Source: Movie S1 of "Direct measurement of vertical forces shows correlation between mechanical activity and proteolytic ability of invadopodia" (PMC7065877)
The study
The authors use ERISM, an interference-based force imaging method, to measure vertical forces under human head and neck squamous carcinoma cells (UM-SCC-1). They study invadopodia, small actin-rich protrusions that can degrade extracellular matrix. Cells sit on a soft elastomer between two thin gold mirrors; local changes in its thickness are converted to stress. Invadopodia are classed as mature or immature by whether they degrade a fluorescent gelatin coating (not shown here).

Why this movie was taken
It is the example of a cell with immature invadopodia; Movie S2 is its counterpart with predominantly mature ones. Left: phase contrast. Middle: ERISM stress map, Fourier-filtered to remove broad deformations from whole-cell contractility; colour bar +10 (white) to -20 Pa (black), negative (dark) presumably downward push. Black and blue circles mark two invadopodia. Right: integrated force (pN) of these two against time, apparently in matching colours. Printed clock 0.0 to 72.5 min, 30 frames, so about 2.5 min apart. Scale bar 10 µm. No drug treatment is mentioned.

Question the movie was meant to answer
How does the vertical force at individual immature invadopodia behave over time?

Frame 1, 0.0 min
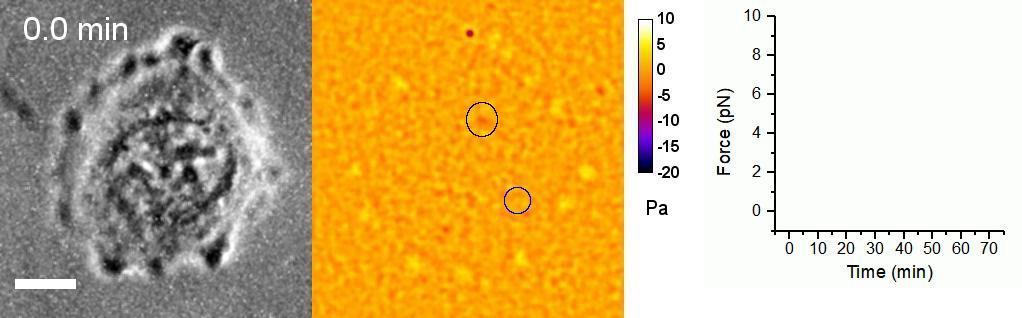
The system is a single UM-SCC-1 carcinoma cell spread over about 30-40 µm on an elastomer soft enough to dent under piconewton forces. In other work, invadopodia form on the ventral membrane as cores of Arp2/3-branched actin stabilised by cortactin. Polymerisation against the membrane pushes the core into the substrate, while surrounding adhesions and actomyosin probably pull up to balance it. Mature invadopodia also deliver proteases such as MT1-MMP to digest matrix; immature ones have not yet degraded it detectably. The experiment asks whether an immature protrusion pushes steadily or in bursts, as actin assembly and turnover compete.

At the start, the cell is attached, with phase-dark patches along its margin that are probably thickened edge or ruffles, and a granular central body. Both circled sites lie beneath this body if the two panels are registered, but phase contrast does not resolve invadopodia there. Neither site pushes strongly: the black-circled one shows only a faint indentation of a few pascals, and the blue-circled one is indistinguishable from background. One compact spot near −10 Pa lies close to the cell edge, outside both circles; it could be another protrusion or a substrate defect, and its persistence should help decide. The force plot is still empty.

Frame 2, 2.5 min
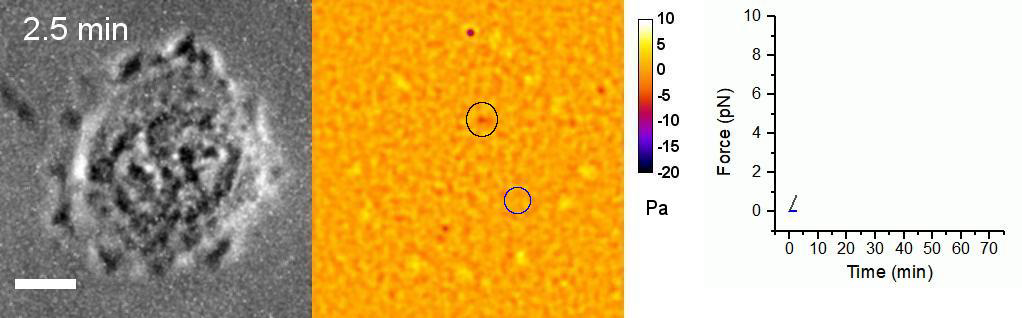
The black-circled protrusion has begun to push harder, while its neighbour stays silent. Its indentation deepens slightly to around −5 Pa, and its integrated force rises from zero to about 0.8 pN, while the blue trace stays at zero. Actin polymerisation is probably outpacing disassembly in that core, although one step this small could still be noise. Because the two sites differ under the same cell, force is probably set locally rather than by a whole-cell change. The zero starting force despite a faint dent at 0.0 min suggests that a detection threshold is applied.

A compact spot under the lower cell body, already faint at 0.0 min, sharpens to around −6 Pa and may be another protrusion gaining strength. The spot near the cell edge is unchanged, which leans towards a stable structure or substrate defect.

Meanwhile the cell remodels its margin: the phase-dark patches change shape and some fade, as expected of ruffles. Fine granules in the body rearrange, but the larger dark bodies inside the central ring keep their arrangement and may be nucleoli.

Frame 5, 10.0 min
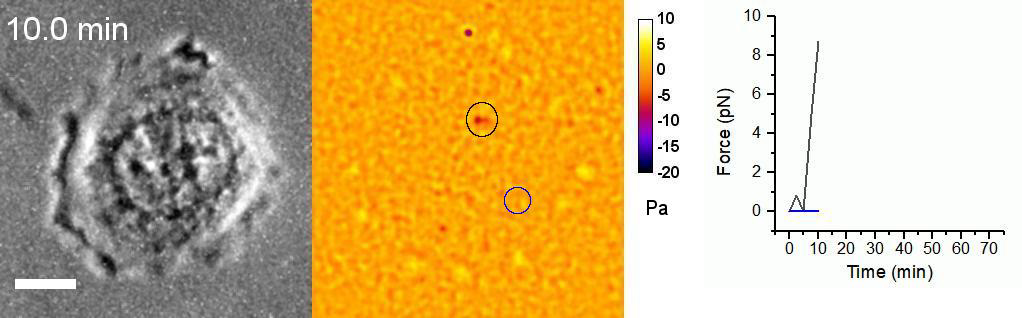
The black-circled invadopodium does not build on its first small push: its force falls back to zero at 5.0 min, then climbs to about 5 pN at 7.5 min and nearly 9 pN at 10.0 min. The dent deepens to roughly −8 Pa with it and grows a weaker lobe about 1.3 µm to one side, so this second rise is well beyond the earlier flicker and may involve two adjacent cores. Actin assembly has probably restarted or strengthened, although a stronger actomyosin counter-pull around it could also deepen the dent; a detection threshold may exaggerate the jump from zero. The blue-circled site stays at zero, which strengthens the case for local control.

The spot under the lower cell body persists, while the spot near the cell edge lies just beyond the visible margin and hardly changes, further favouring a substrate defect.

The cell gathers separate edge patches on one flank into a continuous phase-dark ridge, probably a ruffle.

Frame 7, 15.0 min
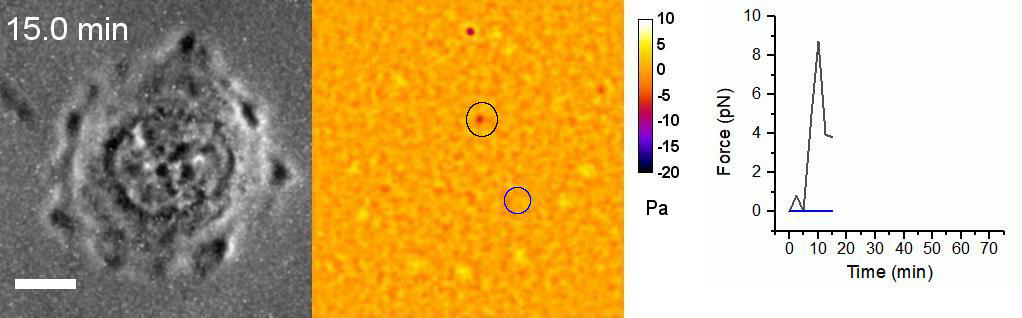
The black-circled invadopodium loses more than half of its push within one frame interval and then holds a weaker one: its force drops from nearly 9 pN to about 4 pN at 12.5 min and stays there at 15.0 min. The centre of the dent remains around −6 to −7 Pa, but its side lobe is gone, so much of the lost force comes from a smaller pushing area. Probably part of the actin core, or a short-lived neighbouring core, disassembled while the main core survived; a weaker actomyosin counter-pull is also possible. The blue-circled site still exerts no detectable force.

The spot under the lower cell body, still present at 12.5 min, has faded almost to background. It was faintly present from the start, so it lasted at least 12.5 min, which suits a transient protrusion, while the spot near the cell edge persists.

The cell breaks its continuous flank ridge into separate phase-dark patches and forms new ones on the opposite flank, consistent with rapid ruffle turnover.

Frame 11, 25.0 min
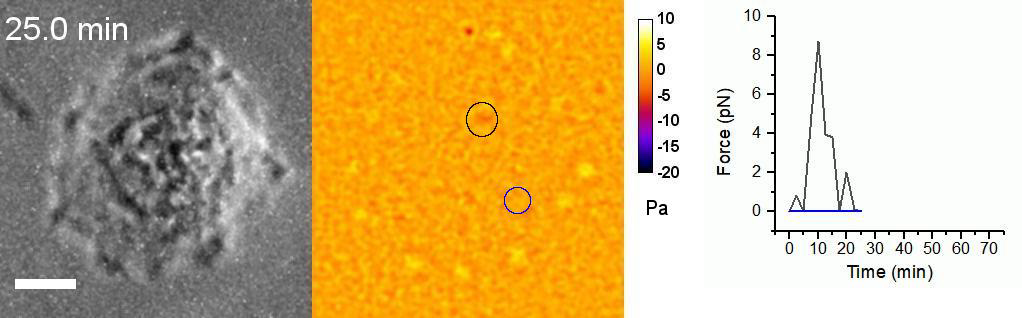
The black-circled invadopodium ends its main push and manages only one weak restart, which comes from a slightly different place. Its force falls from about 4 pN to zero at 17.5 min, recovers to about 2 pN at 20.0 min, then returns to zero at 22.5 and 25.0 min. At the restart the deepest point, about −5 Pa, lies about 1.3 µm from the first burst's centre, where the side lobe stood at 10.0 min. Probably a second core close by now carries the push while the first has mostly disassembled, although one core drifting or broadening is possible. A shallow dent outlasts the zero readings, fading to about −4 Pa by 25.0 min, so the site probably weakens below the detection threshold rather than vanishing. Three unequal pushes in 25 min suggest intermittent activity, but are too few to call a rhythm. The blue-circled site remains silent.

The spot beyond the cell edge roughly halves at 25.0 min, as off-cell marks on the substrate also lose contrast. Reduced measurement contrast therefore explains its fading, still fits a fixed defect, and may exaggerate the faintness of the dent.

The central ring, probably the nuclear outline, looks angular and partly indistinct at 25.0 min, but its dark bodies show no clear rotation, so a focus change or brief deformation is more likely.

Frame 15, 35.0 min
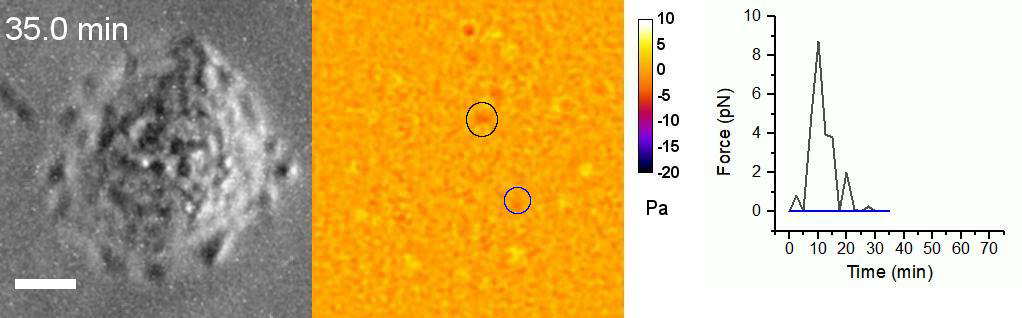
The black-circled invadopodium stays in a weak, nearly silent state. Its force flickers to about 0.2 pN at 27.5 min and then reads zero through 35.0 min, yet a shallow dent of roughly −3.5 to −5 Pa, clearly deeper than the background, remains, centred mostly on the second lobe. This supports a core that persists just below the detection threshold: actin assembly probably only balances turnover, with too little net push to register. The flicker is too small to count as another push. Fixed marks off the cell lose contrast over the same period, so part of this quiet may be reduced sensitivity, and it is not clear that the site is running down. The blue-circled site remains silent.

The spot beyond the cell edge is still present but shallow, in step with those off-cell marks, which favours a fixed defect. Just inside the margin near it, another spot shows at about −4 Pa at 27.5 min and flickers faintly until 35.0 min, perhaps a weak protrusion.

The cell keeps remodelling its margin despite this quiet: curved ridges on both flanks at 30.0 min break into separate patches by 35.0 min. The central ring is rounder again by 30.0 min with its dark bodies in their former arrangement, so the earlier angular look was brief and the nucleus did not rotate.

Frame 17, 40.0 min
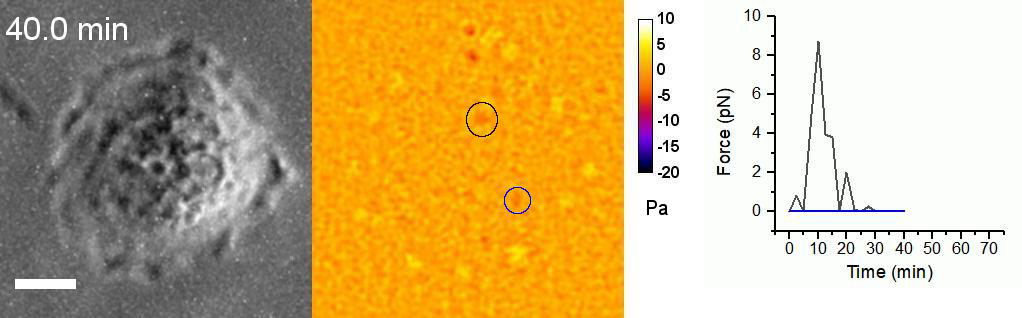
The black-circled invadopodium stays nearly silent: its force reads zero through 40.0 min, and its shallow dent weakens to about −3 Pa while remaining deeper than the background. This again fits a weak remaining core rather than a new push, although substrate contrast is still low. The blue-circled site now shows a faint dent of about −3 Pa, possibly early actin assembly, but its force is still zero and one frame cannot separate it from noise.

The clearest change is near the upper margin, where the spot that flickered from 27.5 min strengthens to roughly −5 to −6 Pa between the older edge spot and the black-circled site. The cell gathers a curved, phase-dark ridge over it, so a ventral protrusion or local edge force is plausible. Its coming and going sets it apart from the older edge spot, which lies outside the cell and varies only with overall contrast, as a fixed defect would.

Inside the cell, a rounded body about 5 µm across becomes distinct beside the dark granules, perhaps a vacuole or macropinosome, or simply one coming into focus.

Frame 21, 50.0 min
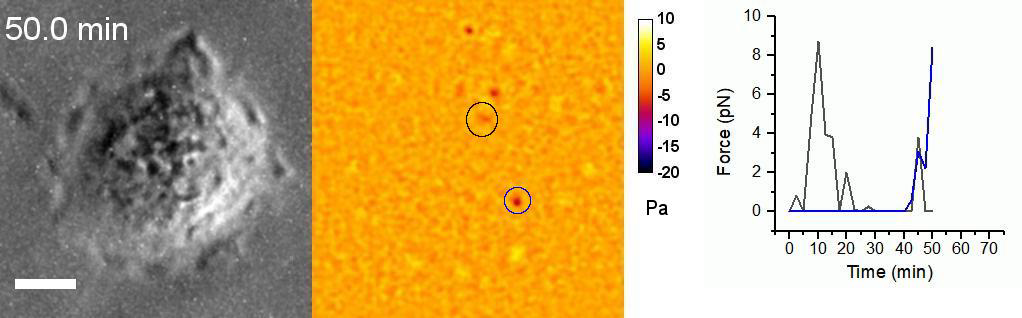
The blue-circled invadopodium switches on after 40 min of silence, so the faint dent at 40.0 min was probably its real onset. Its force rises from about 0.5 pN at 42.5 min to 3 pN at 45.0 min, slips to about 2 pN, then jumps to over 8 pN at 50.0 min as the dent deepens to roughly −10 Pa. Actin assembly probably stalls briefly and then outpaces turnover, although stronger actomyosin counter-pull could contribute.

The black-circled site pushes again, to nearly 4 pN at 45.0 min across both its lobes, then reads zero from 47.5 min while a dent of about −4 Pa remains. Both sites rise between 42.5 and 45.0 min, the blue one having started a frame earlier. This permits a brief cell-wide stimulus, but substrate contrast also recovers at this time, which could exaggerate the shared rise. The later divergence favours local control of how long each push lasts.

The spot inside the upper margin deepens to about −7 Pa at 42.5 min and fades by 45.0 min, against the improving contrast, so its loss is real. Another becomes distinct near the black circle at 42.5 min, strengthens to about −8 Pa and persists, probably a new protrusion. Meanwhile the cell draws its upper margin into a dark peak.

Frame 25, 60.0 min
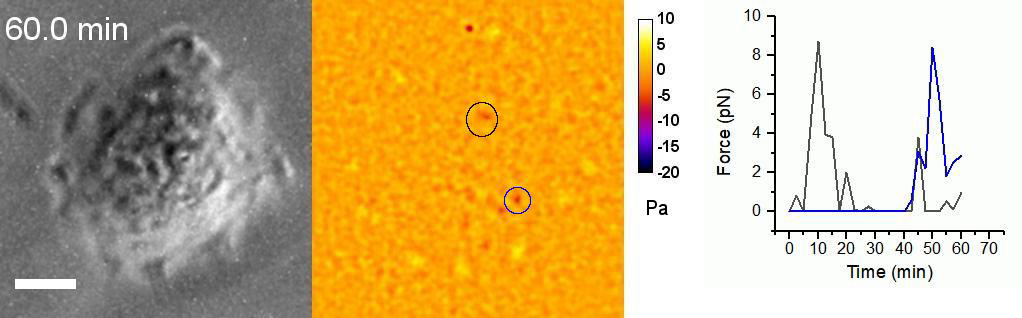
The blue-circled invadopodium ends its strong push quickly but does not go silent: its force falls from over 8 pN to about 6 pN at 52.5 min and 2 pN at 55.0 min, then recovers slightly to nearly 3 pN as a shallower dent remains. Its burst resembles the black-circled site's strongest one: a similar peak, a steep loss within minutes, then a weaker residual push. Probably most of the actin core disassembles, or its actomyosin counter-pull relaxes, while enough core survives to restart assembly. The black-circled site only flickers, reaching about 1 pN at 60.0 min, with its dent again centred on the second lobe.

About 3 µm from the blue-circled site, a new spot is faint at 55.0 min, deepens at 57.5 min and weakens by 60.0 min, suggesting a short-lived neighbouring protrusion. The spot near the black circle disappears by 57.5 min after roughly 12 min, so it too was transient. The edge spot deepens from 55.0 min as off-cell marks also sharpen, so this is better measurement contrast; the fall in blue-circled force goes against that trend and is real.

The cell broadens its upper peak into a curved, phase-dark margin, showing continued edge remodelling.

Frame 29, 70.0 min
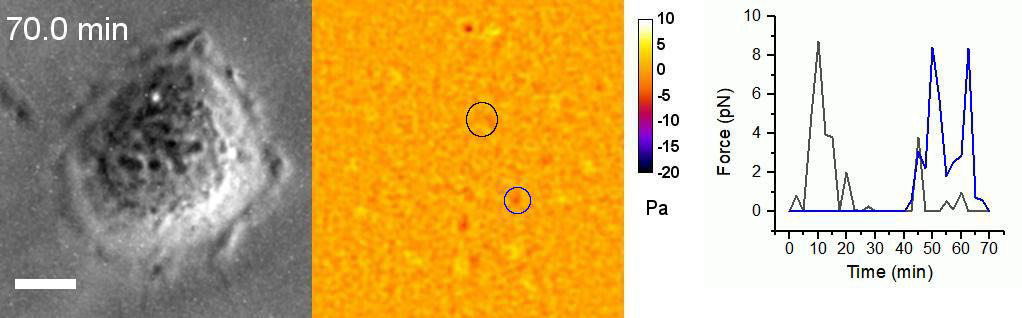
The blue-circled invadopodium fires a second, briefer burst: its force jumps from about 3 to over 8 pN by 62.5 min as the dent deepens, collapses below 1 pN by 65.0 min and reaches zero at 70.0 min, though a faint dent stays. A residual core was therefore probably able to rebuild its push within minutes and lose it just as fast, through actin turnover or a released actomyosin counter-pull. The strongest bursts at both sites peak at 8-9 pN, perhaps reflecting a limit on core size, though three peaks are few.

The black-circled site drops to zero as its neighbour surges, again favouring local control. By 65.0 min even its residual dent, present in every earlier frame, has sunk to background while substrate contrast is still good. Its core has probably disassembled or moved away, unlike during its earlier quiet spells.

Under the lower cell body, another compact spot, faint from 57.5 min, strengthens from 62.5 min, is deepest at 67.5 min and weakens by 70.0 min, probably another transient protrusion. The edge spot and off-cell marks also weaken at 70.0 min, so reduced measurement contrast exaggerates this last fading.

The cell smooths one flank and sharpens its upper margin into a peak, giving an angular outline that suggests tension along its edge. Two small phase-bright bodies become prominent above and beside the central ring, perhaps vacuoles.

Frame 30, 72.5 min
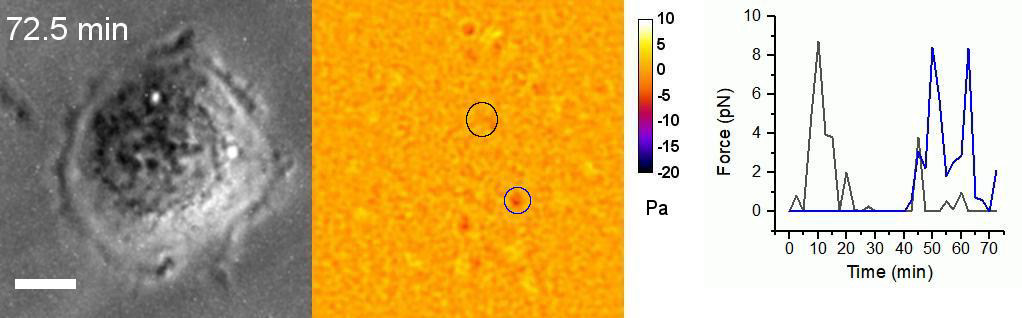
The blue-circled invadopodium starts pushing again just as the movie ends: its force rises from zero to about 2 pN as the dent deepens to roughly −5 to −6 Pa. The faint dent left at 70.0 min suggests that a core, or the machinery that nucleates one, survived the zero reading, allowing actin assembly to outpace turnover again, although one point cannot show whether a third burst follows. The black-circled site remains at zero without a clear dent, so again only one site is active.

The edge spot weakens further together with off-cell marks on the substrate, as expected of a fixed defect seen at lower contrast. The blue-circled dent deepens against this loss, so its restart is probably real and may be underestimated. The spot under the lower cell body persists.

The cell keeps its upper peak and draws the flank beside it into a smooth, continuous phase-dark ridge, so any edge tension suggested by the angular outline has not clearly relaxed.

Over 72.5 min, both immature sites push in irregular, piconewton bursts lasting minutes, separated by weak or undetectable force. Whether this reflects immaturity needs the comparison with Movie S2.

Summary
A spread UM-SCC-1 cell pushes into its soft substrate at small ventral sites, while its margin ruffles throughout. In other work, invadopodial actin cores push down as surrounding adhesions and actomyosin pull up; neither is labelled here, so linking the bursts to actin turnover is inference.

The black-circled site flickers at 2.5 min, peaks near 9 pN at 10.0 min, drops to about 4 pN by 12.5 min and reads zero at 17.5 min. It pushes weakly at 20.0 min from a point about 1.3 µm away, stays nearly silent with a shallow dent, then returns to nearly 4 pN at 45.0 min and about 1 pN at 60.0 min; by 65.0 min the dent is gone. The blue-circled site reads zero until 40.0 min, peaks above 8 pN at 50.0 and 62.5 min, reaches zero at 70.0 min and restarts at 72.5 min.

Probably each core assembles, partly disassembles and rebuilds under mainly local control. Other spots come and go beneath the cell, lasting from a few minutes to 15 min or more. The long-lived spot beyond the cell edge varies with off-cell marks and is probably a substrate defect.

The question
Vertical force at these two immature invadopodia is intermittent: irregular bursts of up to 8-9 pN rise and fall over minutes, separated by weak or undetectable force. The frames at 10.0, 17.5, 45.0, 50.0, 62.5 and 70.0 min show this best. The answer is clear for these sites but partial for immature invadopodia in general. Two sites give too few peaks to establish a period, 2.5 min sampling may miss faster changes, and an apparent detection threshold turns weak pushes into zeros, as the residual dent at 35.0 min suggests. Substrate contrast also dips between about 25 and 42.5 min and at the end, so some of that quiet may be lost sensitivity; the main rises and falls do not follow it. Degradation is not shown, so immaturity rests on the authors' classification. In companion Movie S2, two sites in a cell with predominantly mature invadopodia fluctuate at about 8.5-14 and 1.5-13 pN over 29 min without reaching zero. This suggests that long silences go with immaturity, but it compares one cell and two sites on each side. In other work, podosomes of dendritic cells and macrophages oscillate in actin and force over several minutes (PMC10202956), a related behaviour more regular than that seen here.

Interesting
1. The strongest peaks at both sites reach 8-9 pN. Core size or the counter-pull may cap force; confidence is low with three peaks, and sites in Movie S2 reach 13-14 pN, so any cap would be specific to these sites or this stage. Measuring many sites with labelled actin, with and without partial Arp2/3 or myosin II inhibition, would test this.

2. Sites push again after reading zero: the black-circled one at 45.0 min, the blue-circled one at 72.5 min. A dent remains through these zeros, so a weak core may simply persist; a lasting scaffold, perhaps TKS5 or cortactin, could also mark the site. The 1.3 µm shift within the black circle suggests that neighbouring cores may take turns. Reactivation is fairly certain; the scaffold and the second core are guesses. Imaging tagged TKS5, cortactin and actin alongside ERISM would separate these.

3. Both sites rise by 45.0 min, the blue one from 42.5 min, then diverge. A brief cell-wide signal, such as a calcium or Src pulse, could start pushes that local turnover ends. Confidence is low, since one coincidence may be chance and substrate contrast recovers at the same time. Cross-correlating many sites, with a calcium or Src reporter and an off-cell contrast control, would test it.

